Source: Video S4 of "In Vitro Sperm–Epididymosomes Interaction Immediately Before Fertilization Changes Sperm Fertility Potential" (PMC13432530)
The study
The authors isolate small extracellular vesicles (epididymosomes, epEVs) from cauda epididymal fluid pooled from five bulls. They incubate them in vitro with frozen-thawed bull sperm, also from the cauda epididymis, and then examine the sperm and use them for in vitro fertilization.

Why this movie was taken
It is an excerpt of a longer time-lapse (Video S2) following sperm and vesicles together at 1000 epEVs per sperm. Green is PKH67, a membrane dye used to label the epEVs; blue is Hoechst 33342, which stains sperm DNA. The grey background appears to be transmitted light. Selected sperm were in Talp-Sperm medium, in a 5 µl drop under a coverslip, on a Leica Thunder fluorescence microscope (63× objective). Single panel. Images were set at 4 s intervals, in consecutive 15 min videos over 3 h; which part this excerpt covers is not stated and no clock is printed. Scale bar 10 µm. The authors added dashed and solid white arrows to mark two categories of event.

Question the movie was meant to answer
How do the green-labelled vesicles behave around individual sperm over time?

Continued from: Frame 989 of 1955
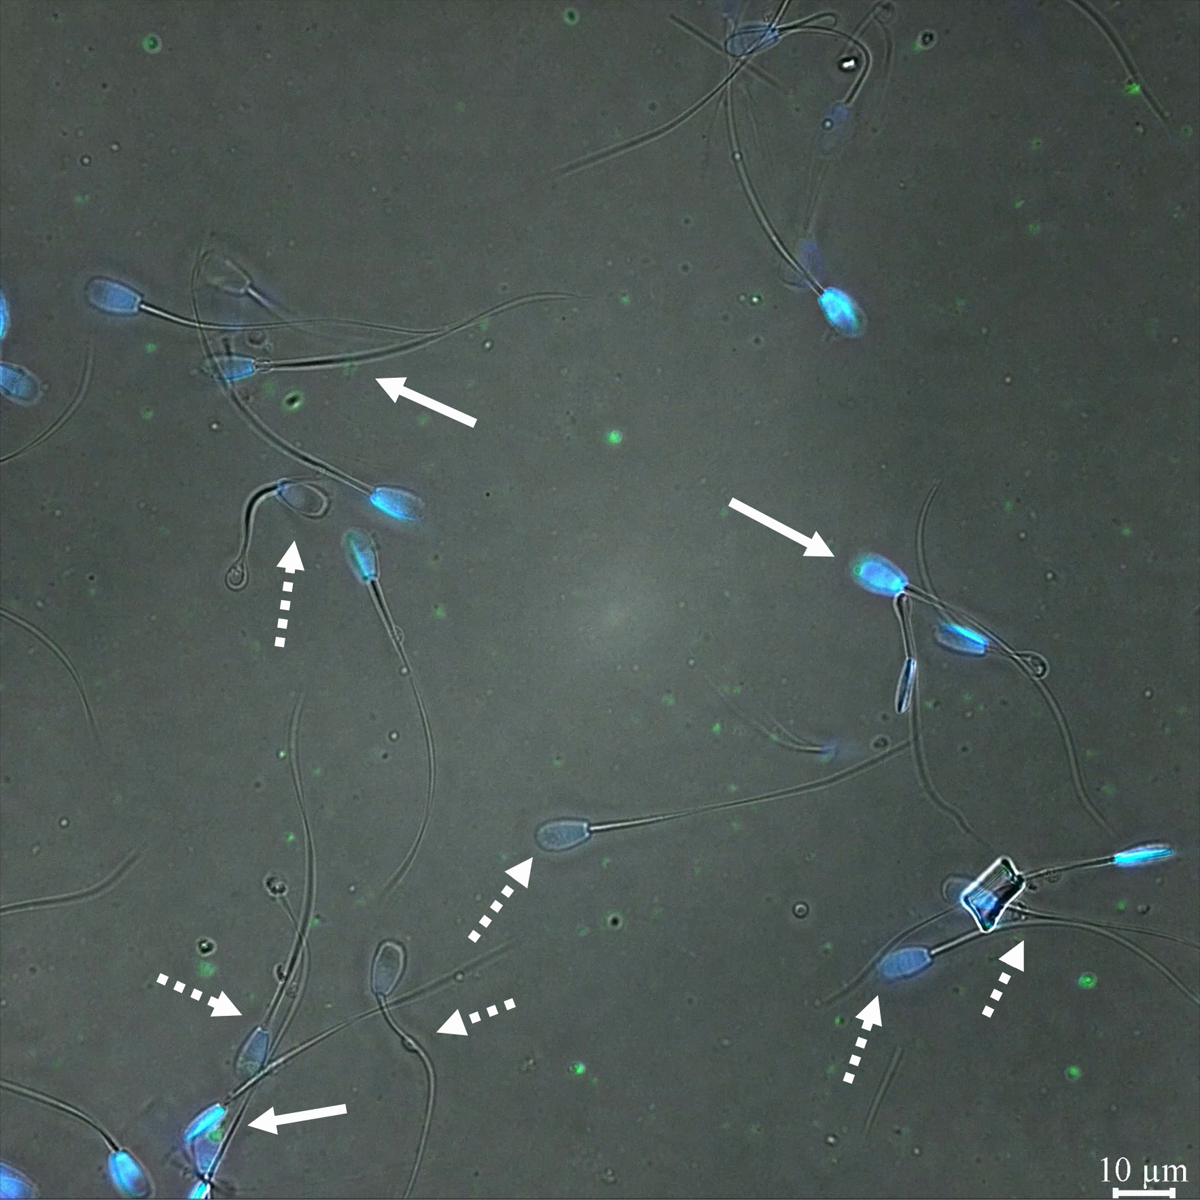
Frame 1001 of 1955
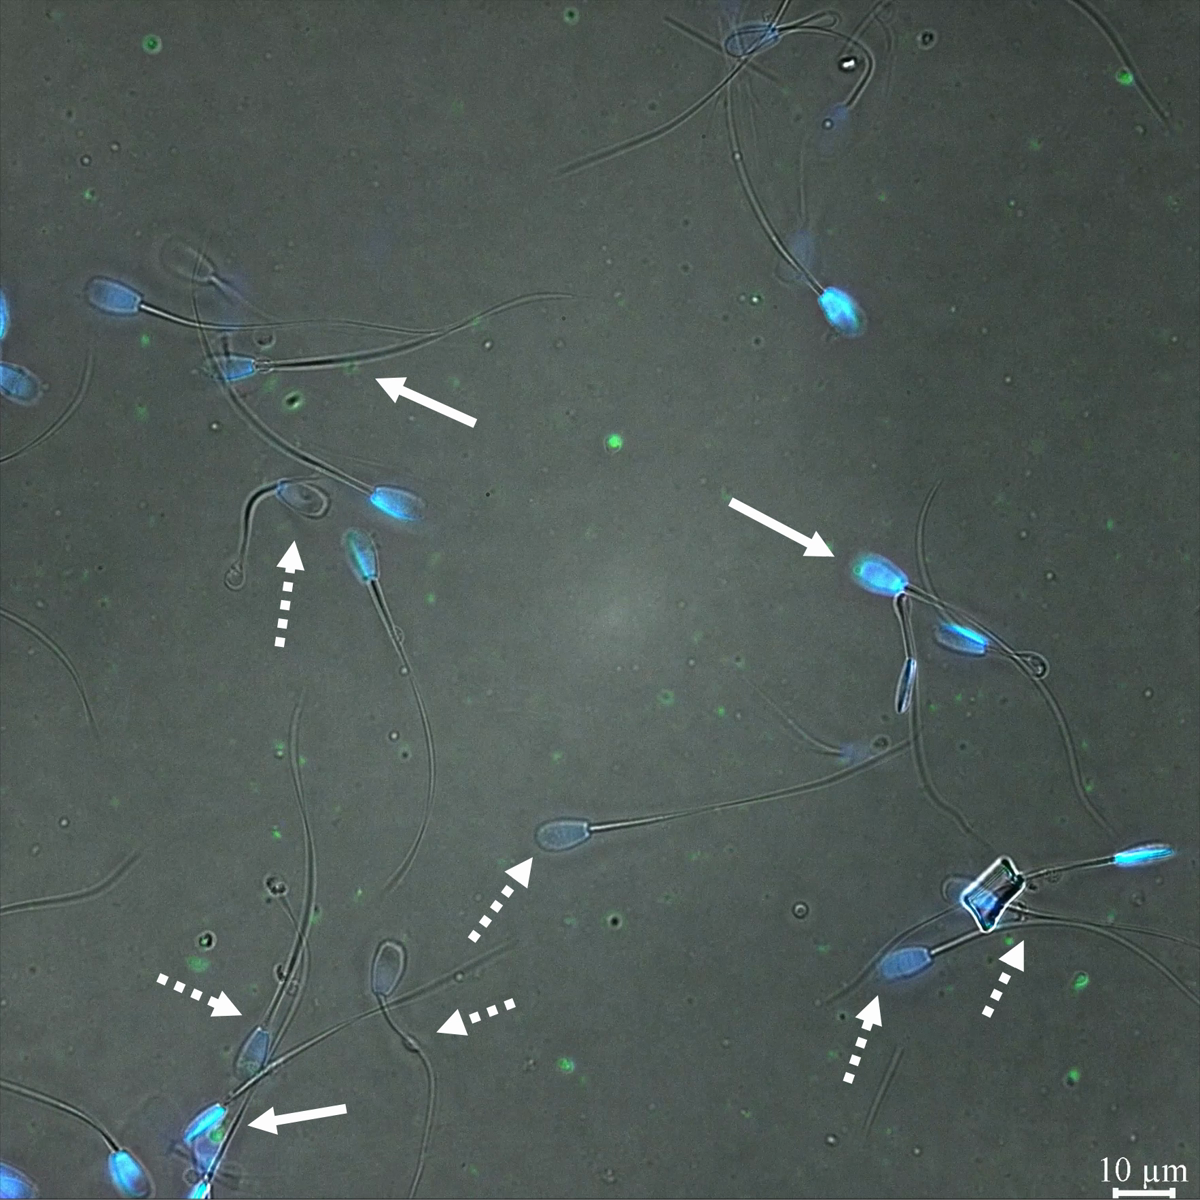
The PKH67 punctum at the upper-right flagellum is probably not held. It shifts about 2 µm along and slightly off the tail, a step like that of several free puncta, so passing or loose contact fits better than firm binding. The brightest free punctum moves less than 1 µm with no sperm beside it. Standing still briefly is therefore not proof of attachment, and only long persistence against flow is convincing. Label at both solid-arrowed heads still meets that test, with no visible spread into the membrane.

The two free sperm keep moving head-first and apart, by roughly 6 µm near the solid-arrowed tail and 3–4 µm for the PKH67 carrier. Only one new image seems to have been added. If it came 4 s later, these are speeds of about 1–1.5 µm/s, a few times that of typical in-focus puncta but far below vigorous swimming. One short step neither strengthens nor weakens the case for weak swimming, and flagellar beats would be missed at this sampling rate.

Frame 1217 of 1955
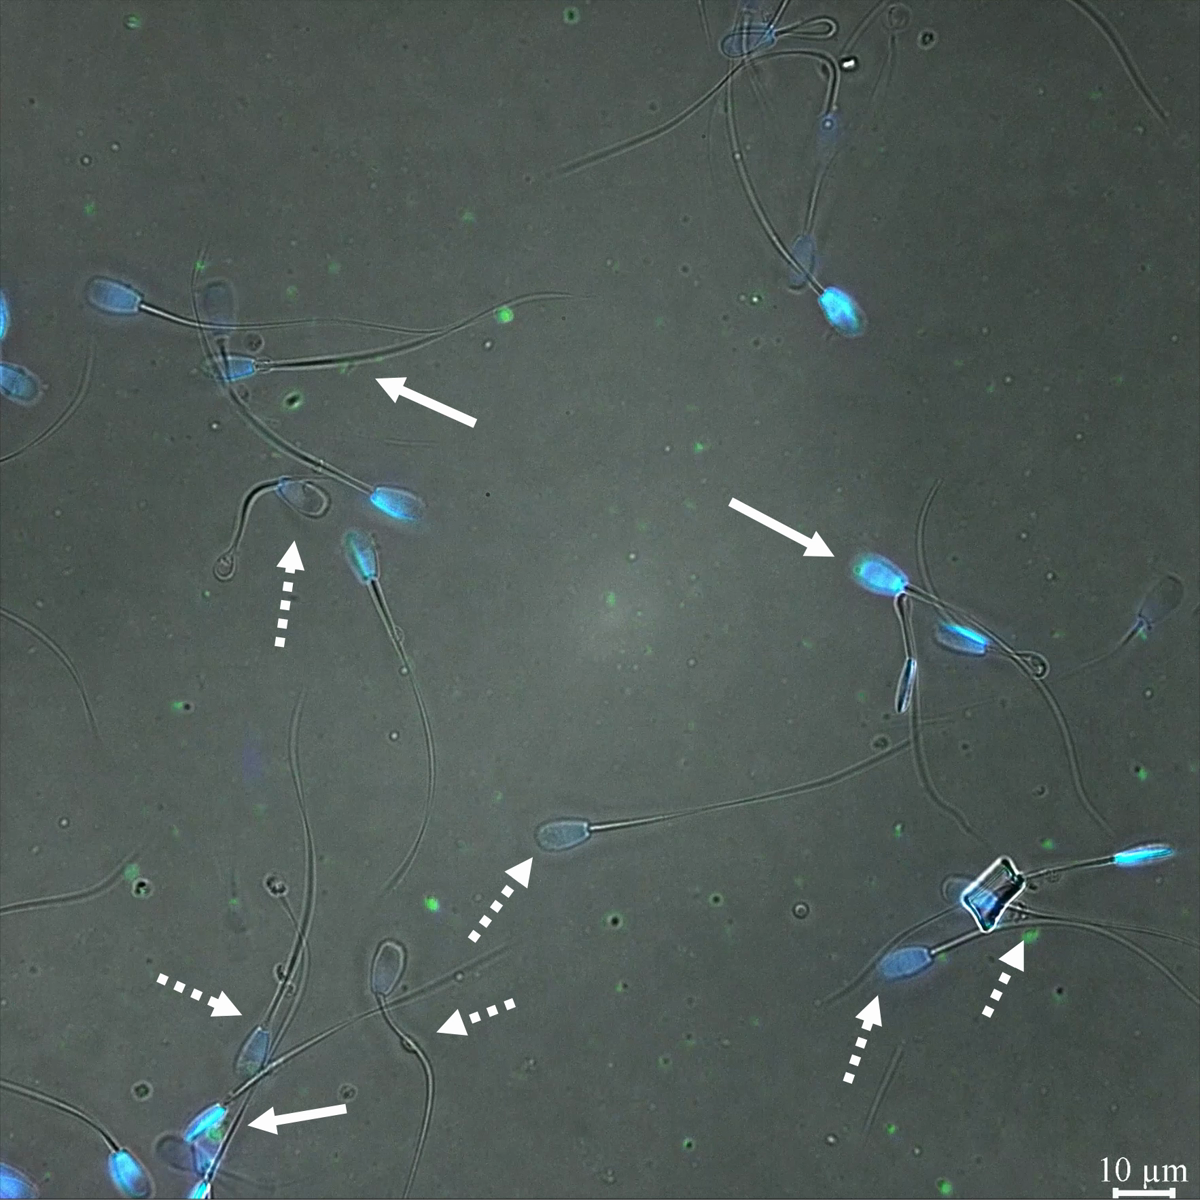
PKH67-labelled material keeps meeting flagella, but flow still wins most encounters. The punctum at the upper-right flagellum has left it, confirming that contact was not lasting. Another bright punctum drifts across the tail region near the lower dashed-arrowed cells and ends beyond it.

The brightest free punctum travels about 28 µm at a fairly steady pace and finally reaches a sperm, touching the distal flagellum of the solid-arrowed tail cell. A second punctum drifts to the flagellum at the right-hand dashed arrow. Both are only candidate contacts, having just arrived. Label at both solid-arrowed heads and the faint trace on that tail persist, without visible spread.

The free sperm that carried PKH67 still does: as it comes into focus, the label sits sharply at its neck. It goes about 58 µm head-first, continuing its arc across the drift of the puncta, at under 1 µm/s if images are 4 s apart; weak swimming fits, vigorous swimming does not. The sperm that reached the tail group passes it and leaves the field. The blurred head beside that group is another cell, faintly present from the start and perhaps adhered or tethered. Late on, a deeply blurred sperm crosses the field in steps of tens of micrometres.

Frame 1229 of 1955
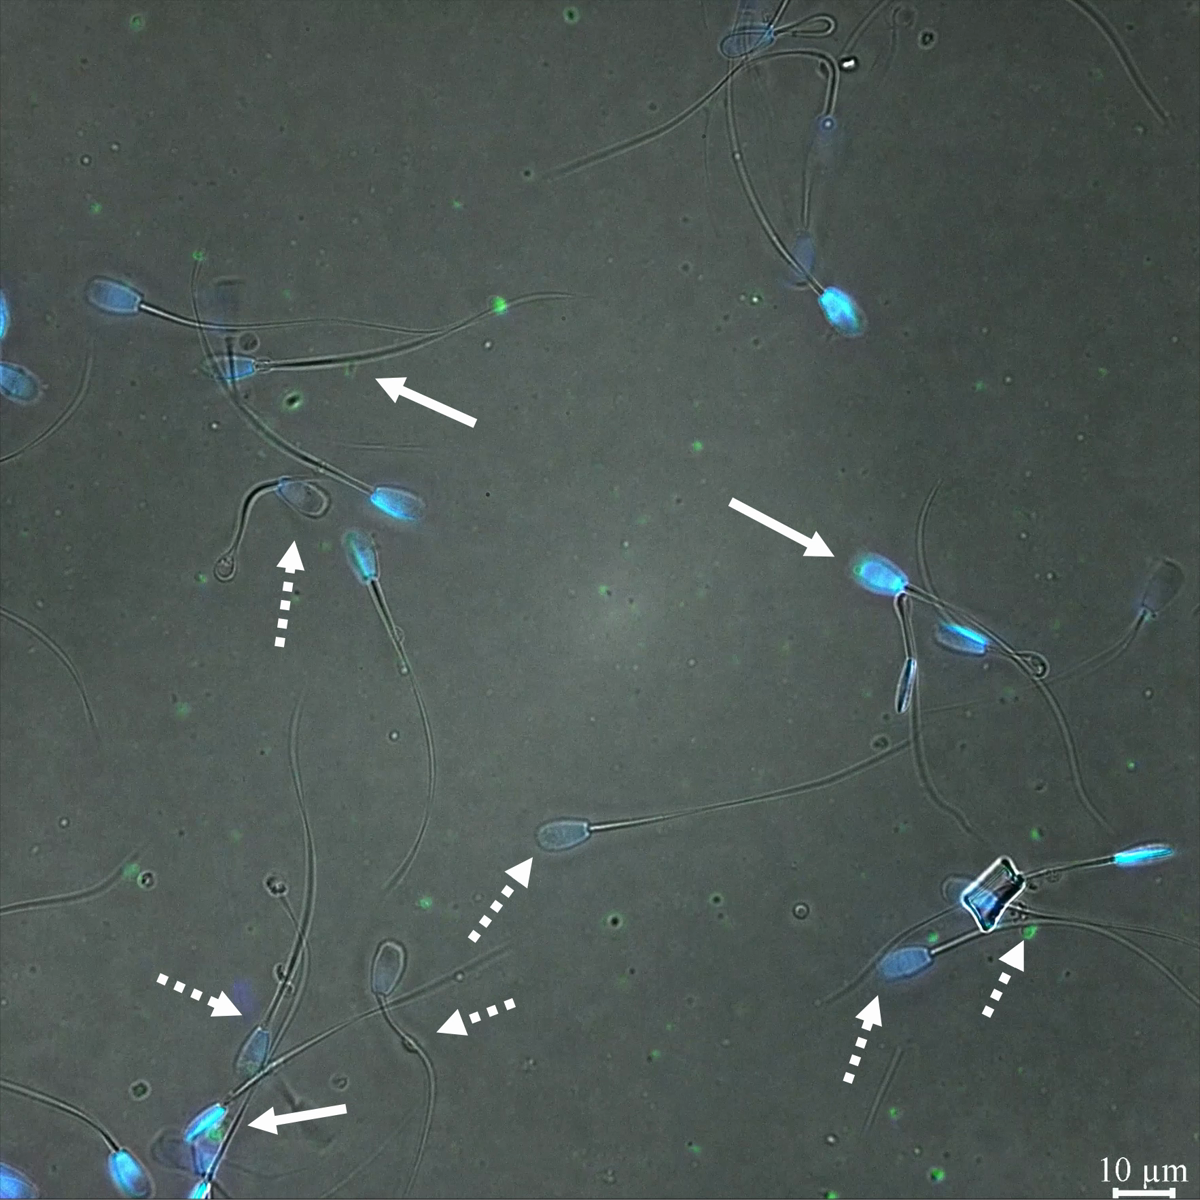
PKH67-labelled material remains within reach of two flagella, but neither contact has lasted long enough to call it binding. The brightest punctum shifts about 2 µm and now overlies the distal flagellum of the solid-arrowed tail cell, while the one at the right-hand dashed arrow moves less than 1 µm. Another bright free punctum nearly holds its position but dims, probably leaving focus. Label at both solid-arrowed heads persists without visible spread.

The clearest movement is a deeply blurred sperm whose Hoechst signal travels about 39 µm toward the crowded heads. This seems to be a single new image, so at 4 s it means roughly 10 µm/s, many times faster than the in-focus puncta. Sluggish swimming or faster flow at another depth could explain it; its flagellum is too blurred to decide.

The blurred head near the tail group shifts about 2 µm and loses sharpness, so firm adhesion, suggested earlier, now looks less likely.

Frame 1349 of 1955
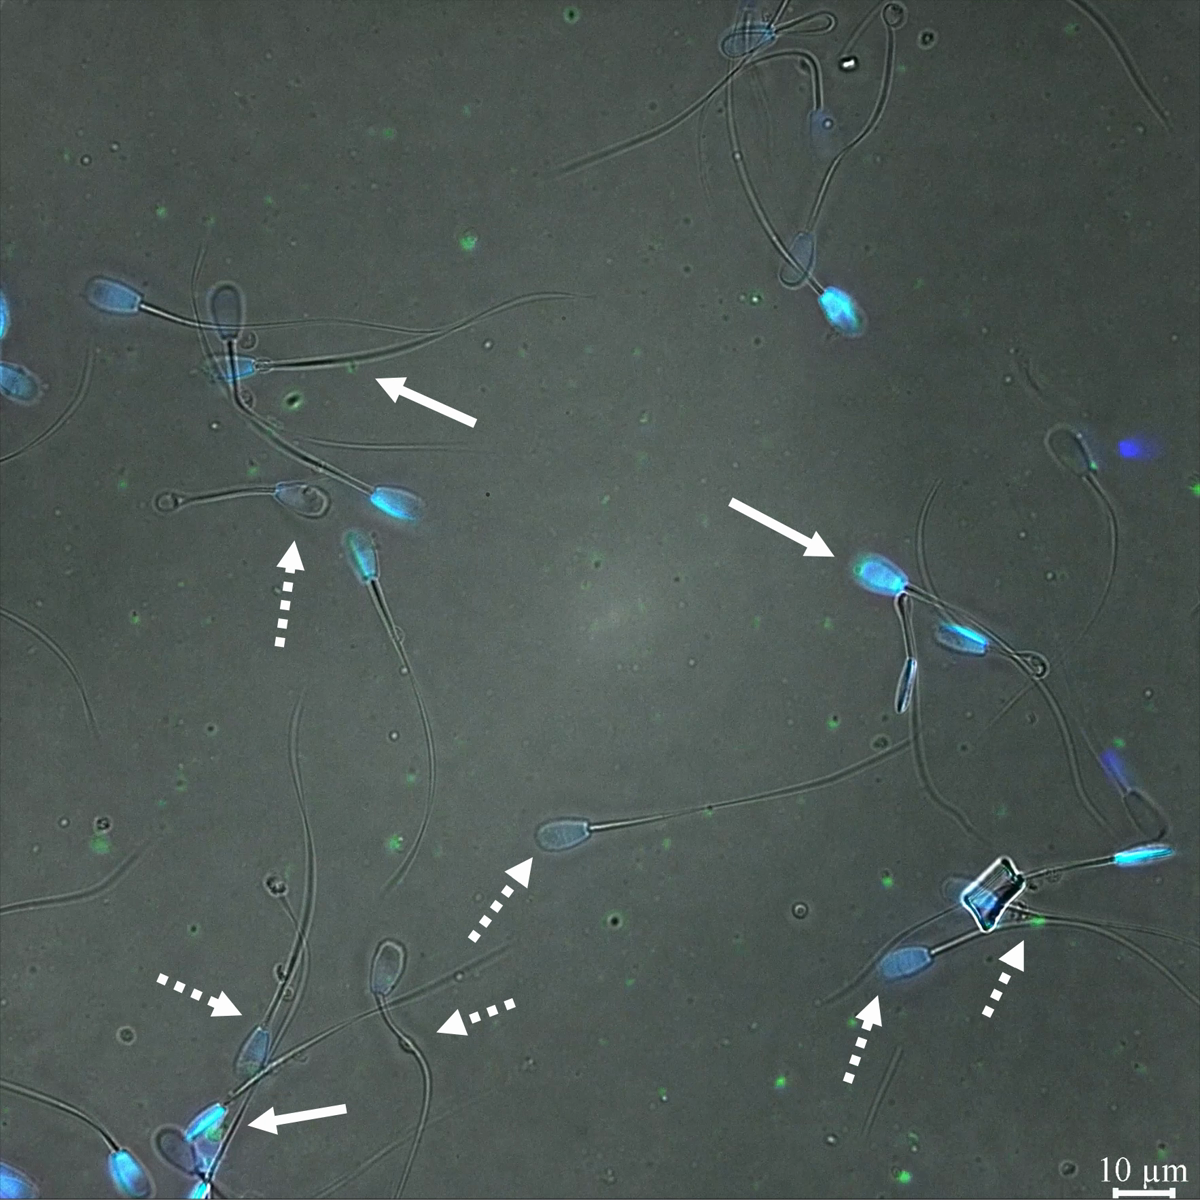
PKH67-labelled material again escapes one sperm while staying with others. The brightest punctum lingers briefly on the distal flagellum of the solid-arrowed tail cell, then drifts about 12 µm away, so touching did not become capture. The punctum at the right-hand dashed arrow still lies on its flagellum after shifting about 2 µm, making this a longer contact, perhaps loose. Label at the solid-arrowed sites persists without visible spread.

The free sperm carrying PKH67 at its neck comes into sharp focus and creeps forward about 16 µm. Another sperm then crosses over it, and within two images its head is shifted about 13 µm sideways and turned, with the label still at the neck. Contact with the passing cell probably pushed it, and the attachment survives. A further sperm descends about 55 µm nearby, head-first in roughly the opposite direction, which favours swimming over shared flow without proving it.

The hook-tailed, dashed-arrowed sperm swings its flagellum tip about 15 µm while its head stays put, plausibly residual motility in an adhered cell. The blurred head near the tail group sharpens in place, reviving tethering as an explanation.

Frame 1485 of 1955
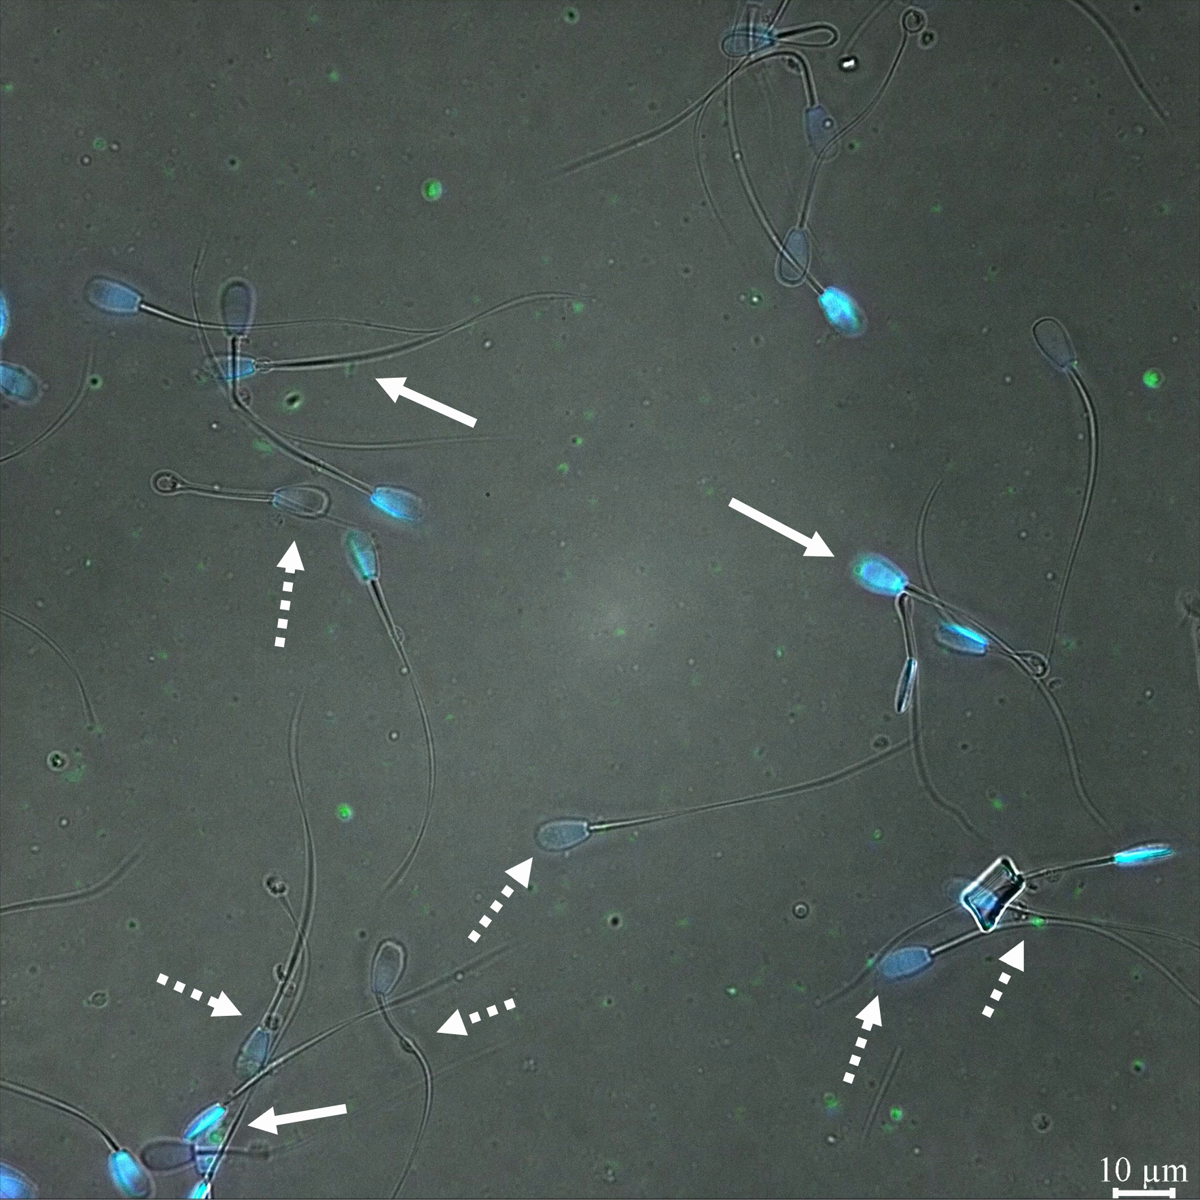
PKH67-labelled material at the right-hand dashed arrow now looks retained: the punctum holds its place on the flagellum while free puncta drift 10–20 µm. Sticking to nearby debris or glass remains possible, but if this is binding, dashed arrows cannot simply mean immediate release. Label at both solid-arrowed heads also persists without visible spread.

The free sperm with PKH67 at its neck rises about 19 µm while slowing to near 0.4 µm/s. A bright free punctum beside it travels a nearly parallel path, about 20 µm, and both slow together late on. Flow can therefore account for its motion now: a cell that earlier arced faster than the puncta has probably lost most of its propulsion. Its neck label is clear early, then fades to a trace after the cell passes through defocus, so partial loss and a focus change cannot be separated.

Among the crowded heads, one weakly stained sperm swings to and fro late on, its head tilting back and forth between images while the label beside it stays put. Steady flow would not reverse like this, so residual motility in a tethered cell is plausible.

